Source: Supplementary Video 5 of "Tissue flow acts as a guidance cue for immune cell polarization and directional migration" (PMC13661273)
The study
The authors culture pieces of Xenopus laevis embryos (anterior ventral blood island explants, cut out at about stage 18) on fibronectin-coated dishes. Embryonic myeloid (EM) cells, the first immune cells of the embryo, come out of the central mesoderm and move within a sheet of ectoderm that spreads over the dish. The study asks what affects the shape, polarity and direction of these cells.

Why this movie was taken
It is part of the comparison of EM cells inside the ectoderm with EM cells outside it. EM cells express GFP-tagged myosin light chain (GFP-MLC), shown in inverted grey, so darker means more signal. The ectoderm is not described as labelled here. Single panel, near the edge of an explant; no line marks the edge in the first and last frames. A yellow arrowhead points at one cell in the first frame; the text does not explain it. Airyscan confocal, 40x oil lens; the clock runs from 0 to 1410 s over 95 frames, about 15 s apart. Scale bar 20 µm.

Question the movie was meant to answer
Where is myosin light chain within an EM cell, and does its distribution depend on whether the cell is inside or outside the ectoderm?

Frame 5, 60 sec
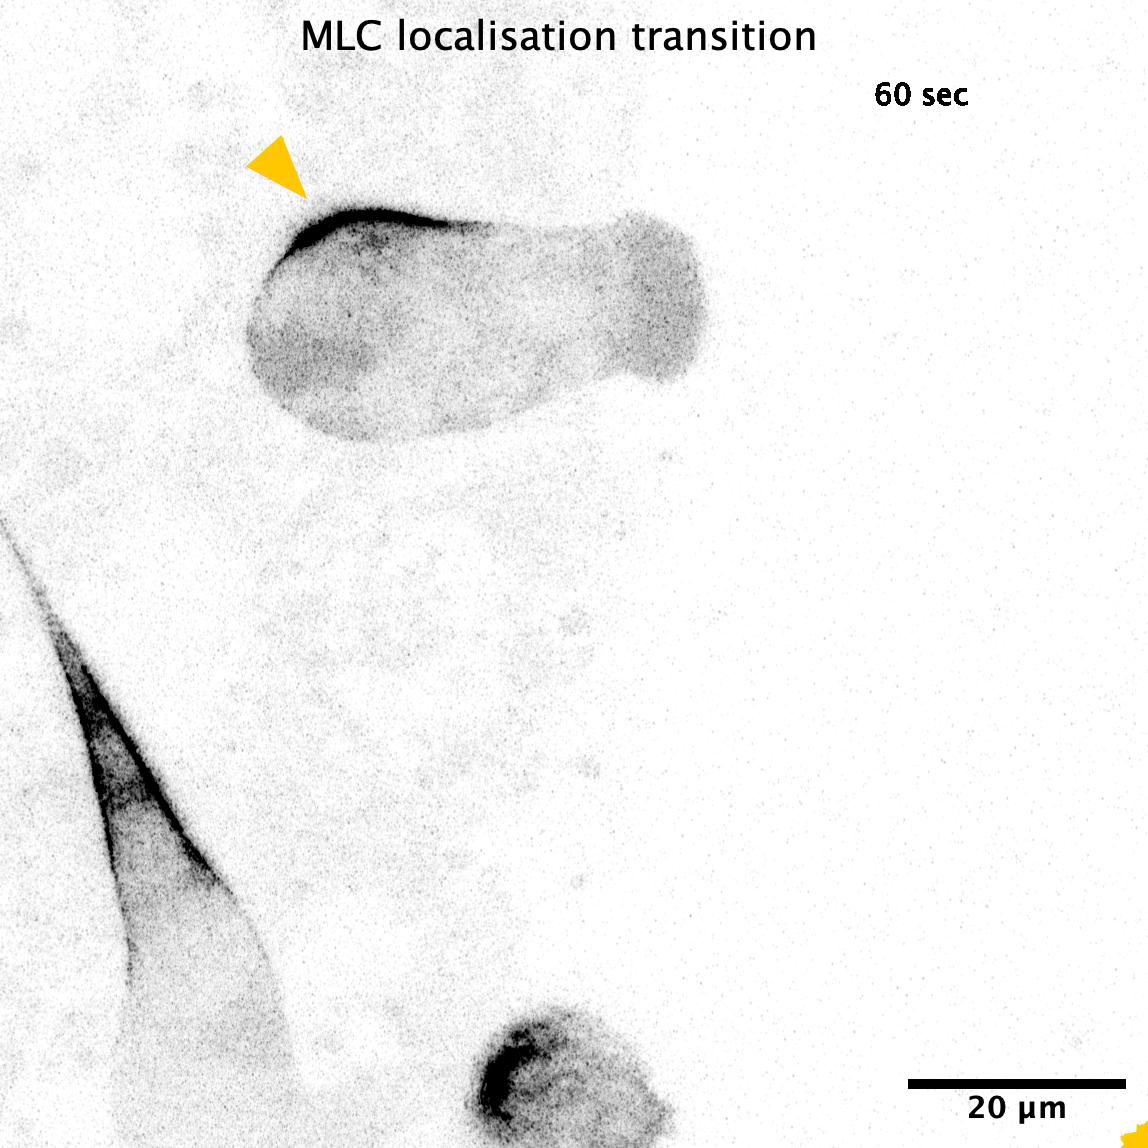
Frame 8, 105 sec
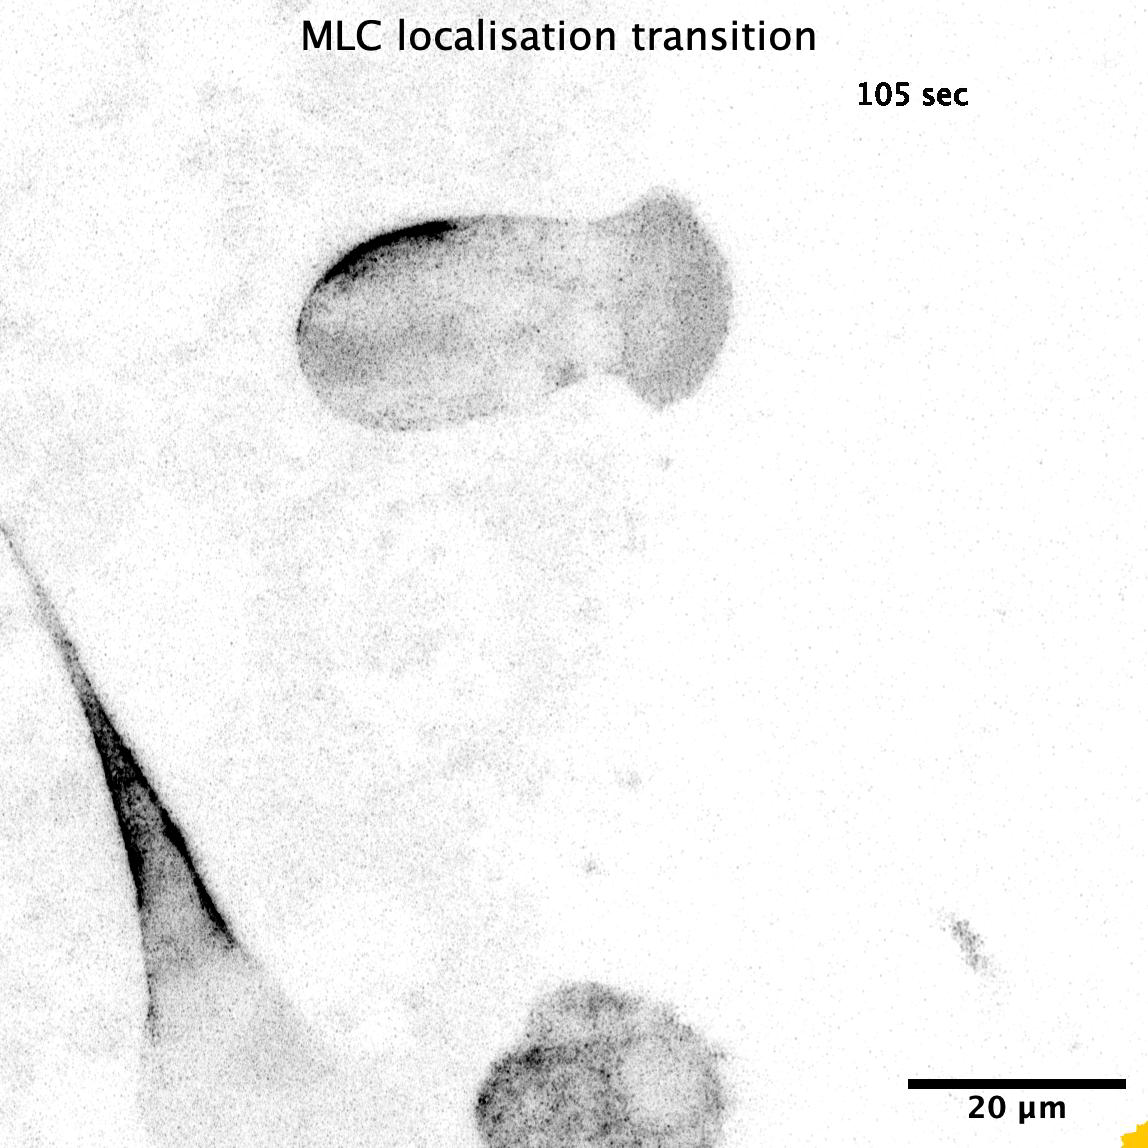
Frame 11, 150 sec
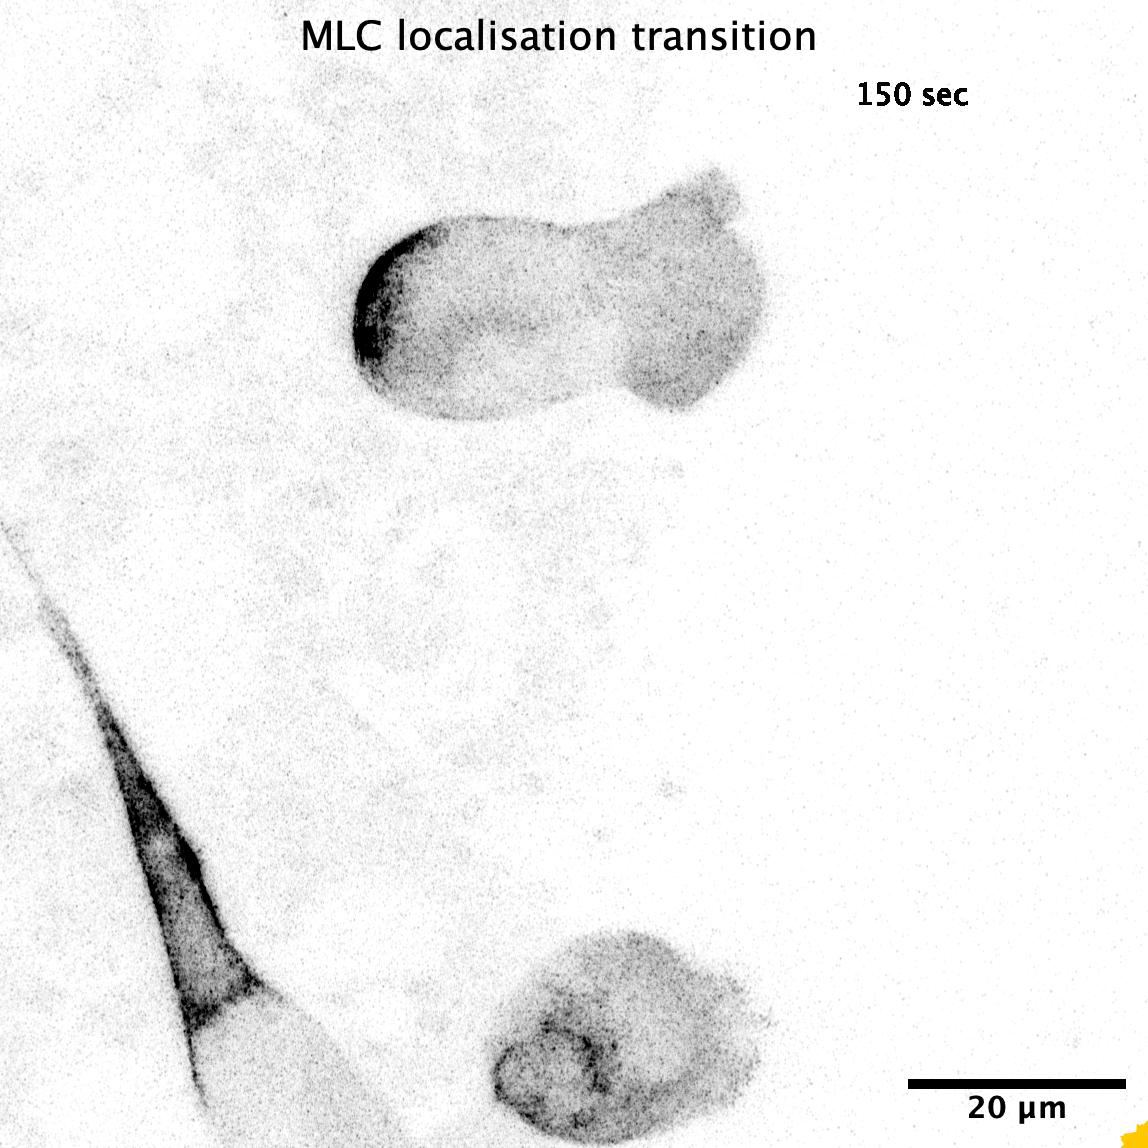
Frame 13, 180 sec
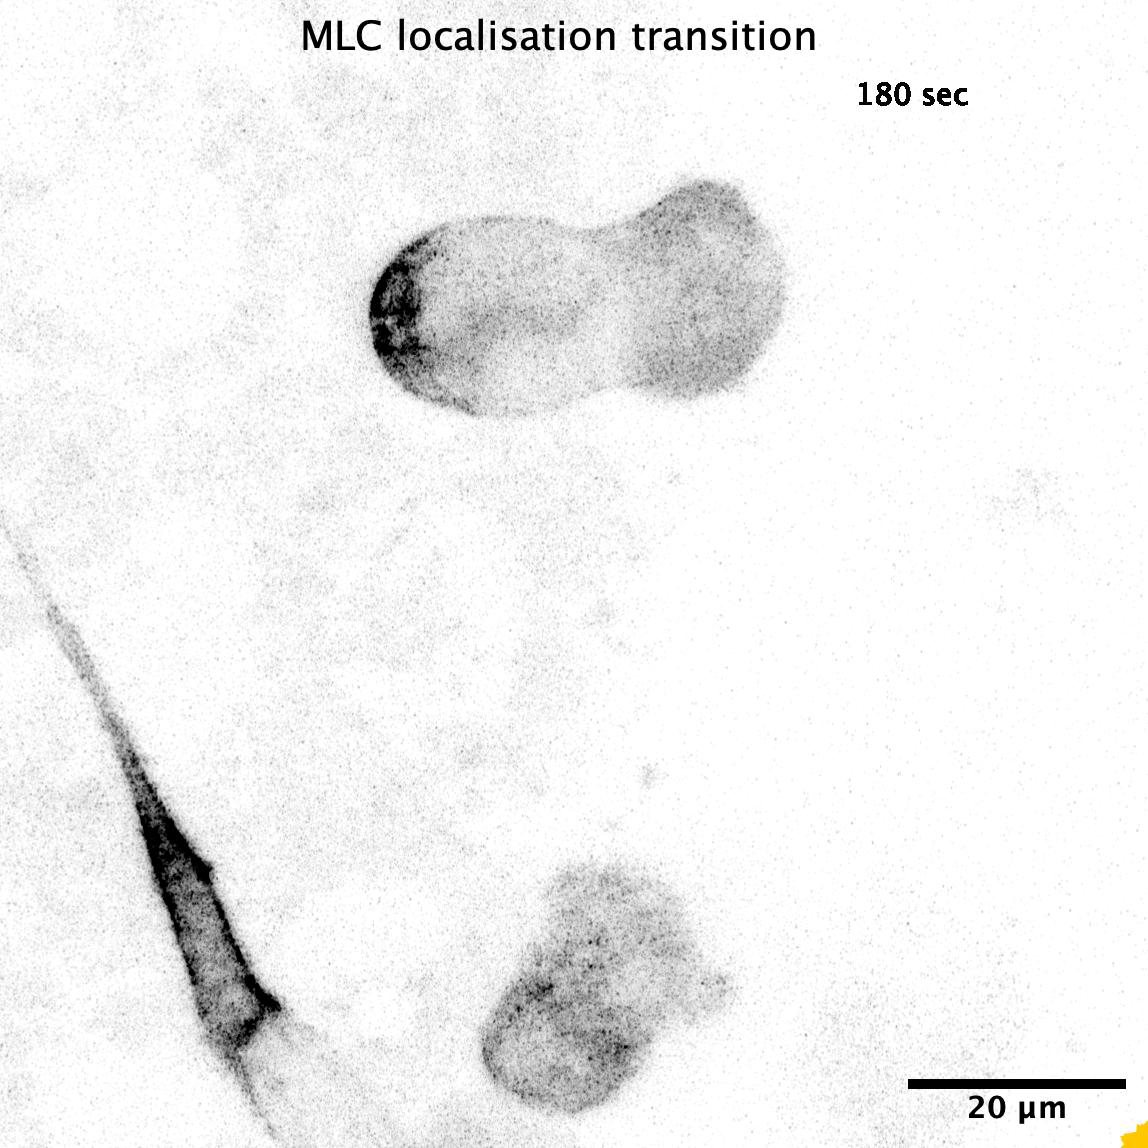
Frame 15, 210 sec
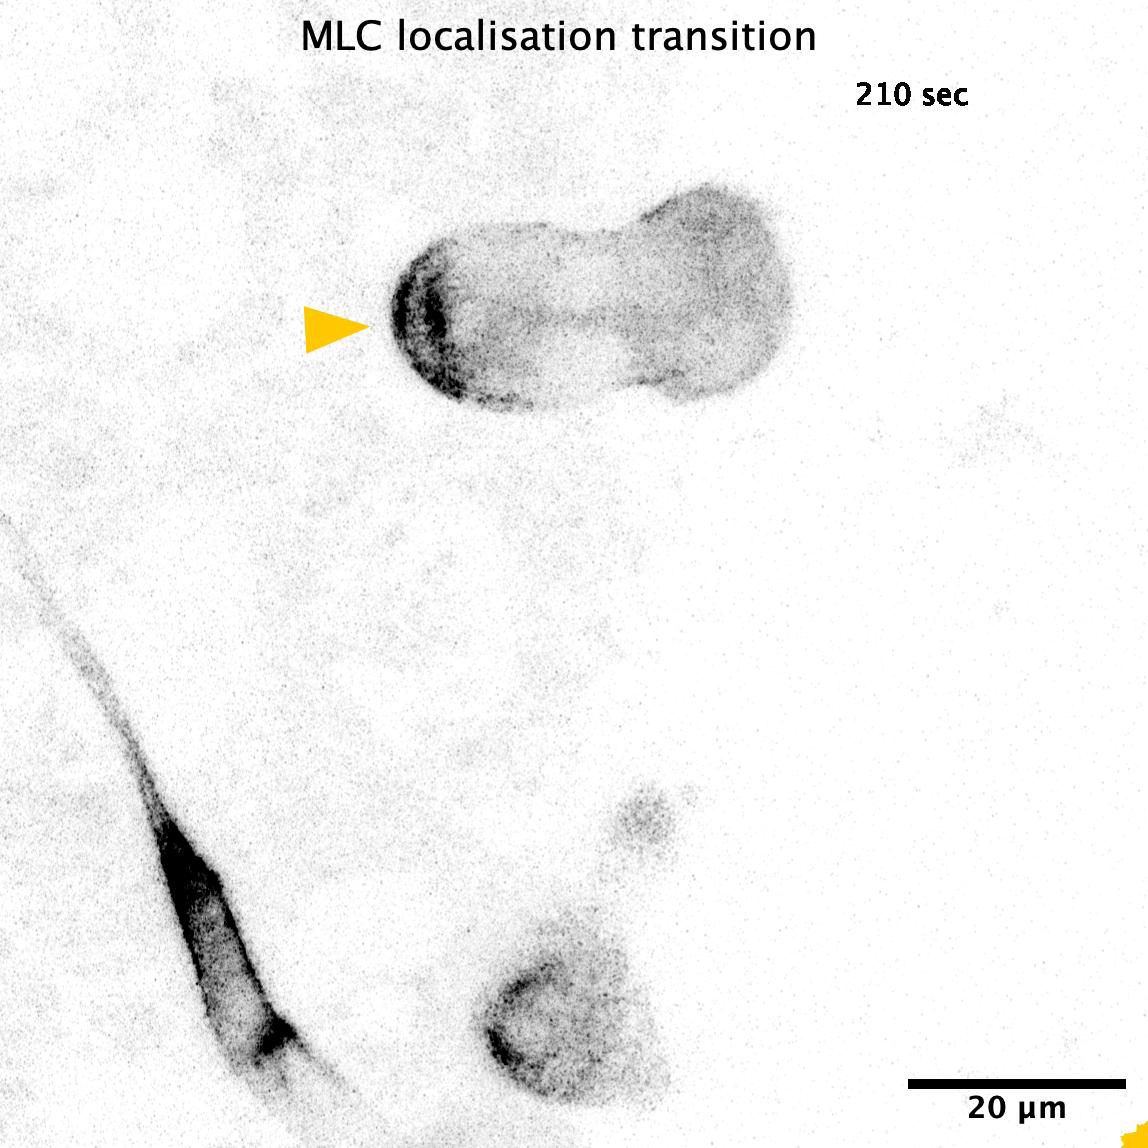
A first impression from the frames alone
A sharp transverse MLC boundary advances and collapses, then a second dense zone forms behind it and holds almost still. Seen: MLC does not fade smoothly from rear to body. Transverse lines cross the tail at 60-120 s and become a band at 150-180 s. The band moves toward the body and collapses to one flank by 210 s. From about 240 s a second, denser zone fills the tail behind it. This zone has an abrupt front edge that, by eye, hardly moves over the dish until about 360 s. Inference: the cell may keep a myosin-rich rear compartment separated from its body by a septum-like or ring-like cortical border. The stationary phase would fit either cortex flowing rearward past the advancing cell or a fixed narrow passage between ectoderm cells that triggers local contraction. Classical rear myosin gradients do not require such a step. A fold or the top surface of a tapering cell could also look like a transverse line.

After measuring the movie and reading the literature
Sharp-edged myosin rear in one frog cell
In one frog embryo immune cell moving through the skin layer, the myosin-rich tail ends at an abrupt line that travels forward with the tail, briefly becomes a band and collapses toward one side, while the dense patch of myosin already behind it thickens and then slows down at about the time the tail does.

Immune cells moving through tissue pull up their rear with myosin. The source paper reports that embryonic myeloid cells inside the ectoderm carry myosin light chain at the rear and lose this arrangement outside. One unmarked neighbour in Video 5 was said to show more: a sharp border between tail and body that advances and collapses, then a second zone that stays still. Everything below rests on that one cell. Tests of ring shape, cortical position, barrier and flow could not be run on a flat, single-channel movie.

The border is real. Faint transverse edges are present from the first frame and make a continuous band at 150-165 s. Signal drops about threefold over 1.6 to 1.9 um in frames 11-14, and the signal summed across the cell drops threefold too. The cell is wider ahead of the edge in frames 4-13, which argues against a thickness effect, but not in frames 14-16, and the type of projection is unknown. The border advances about 18 um at 6.7 um/min while ectoderm texture moves about 0.4 um/min, so it is not pinned to one place in the tissue. It then shifts toward one flank and is lost. The flank bias was opposite in frames 7-8, so the shift is one change in a varying pattern.

The second half of the claim needs correction. The dense zone does not form afterwards: one ridge runs from the first frame, travels with the tail and grows denser. From about 255 s it slows to 1-2 um/min. The tail outline slows as well, to 2-3 um/min, so a stalling rear is the simplest account. The match is imperfect: the zone front is slower than the outline and its centroid slowed slightly earlier. Rearward flow or a local trigger therefore remains possible. The darkest phase is saturated.

A native cell in Video 8 has a myosin-rich rear that drops at the waist near the nucleus. Its drop spans several micrometres, so it supports a rear domain but repeats neither the sharpness nor the sequence.

I favour a myosin-rich rear cap with a mobile front edge. Contraction as the cause is inference. The paper measured myosin only along the outline; its figures could not be opened and may show this cell. Rear sheaths and zones of zero cortical flow are published. What is left is a sharp example of known rear polarity in one cell, worth a three-dimensional check.

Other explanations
1. Fixed narrow gap in the ectoderm triggering contraction: 0.17. For: the zone front slows to 1.1 um/min and the width there stays about 7.5 um. Against: the first edge crosses 18 um of almost static ectoderm, and the zone exists before the stall. Test needed: ectoderm outlines, not resolved here.
2. Rearward cortical flow past an advancing cell: 0.15. For: the outline moves faster than the zone front in frames 18-26 (2.7 against 1.1 um/min); a zone of zero flow is published for stable-bleb cells. Against: the outline also slows strongly. Test needed: speckle tracking, not possible at 15 s; body out of field.
3. Fold, tilt or thickness change: 0.08. Against: summed signal drops threefold while width rises in frames 4-13. This is weakened because the movie is flat and the projection type is unknown, and the width does not rise in frames 14-16.
4. Display artefact: 0.05. Saturation exaggerates the dense zone. Row-averaged values at the first edge (peaks 172-209 in frames 11-15) are below it, though single pixels there may clip.

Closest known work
Nearest opened: PMC4328143 Ruprecht 2015 (passages): stable-bleb zebrafish cells with rear myosin, weak front cortex, rearward cortical flow and a zone of zero flow on adhesive substrate. Left as new: an abrupt rather than graded front, and a transient band at it, in 1 cell.
PMC4598863 Ramalingam 2015 (passages): Dictyostelium rear cortical sheath, called an actin compartment, with rear GFP-myosin II under agar. Differs: no moving transverse band in passages read.
PMC13661273 source (passages): rear MLC in the same cells; the front edge not described in what I read.
PMC12148041 Andrieu 2025 (passages): actomyosin waves travel to the cell rear; here the edge moves forward over the dish with the tail.
PMC11802916 (passages): fly macrophages with cortical rear and lamellar front networks; myosin more punctate.
PMC7588466 (passages): E-cadherin restrains actomyosin backflow at the front of germ cells.
Not opened, abstracts only: PMC3777879 (rear myosin IIA in T cells crossing endothelium), PMC11068741 (rear contraction in confined monocytes), PMC8253594 (leader-bleb necks).

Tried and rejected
First row segmentation merged background and gave a false dip at 27 um; redone, though early widths near 25-30 um still look inflated. The automatic edge finder missed the front in frames 1-3 and 5. First ectoderm registration failed on a software option; replaced by a correlation search, cc 0.63 to 0.92. The 4 um outline is noisy (-1.6 um/min in frames 17-19). Rearward flow was not tracked. In Video 8 the peak at the nuclear front excludes nuclear pixels, which can shape it. Compressed cells with bright tail necks are not a matched case. Frame 24 of their panel looks like overlaid time points and was not used.

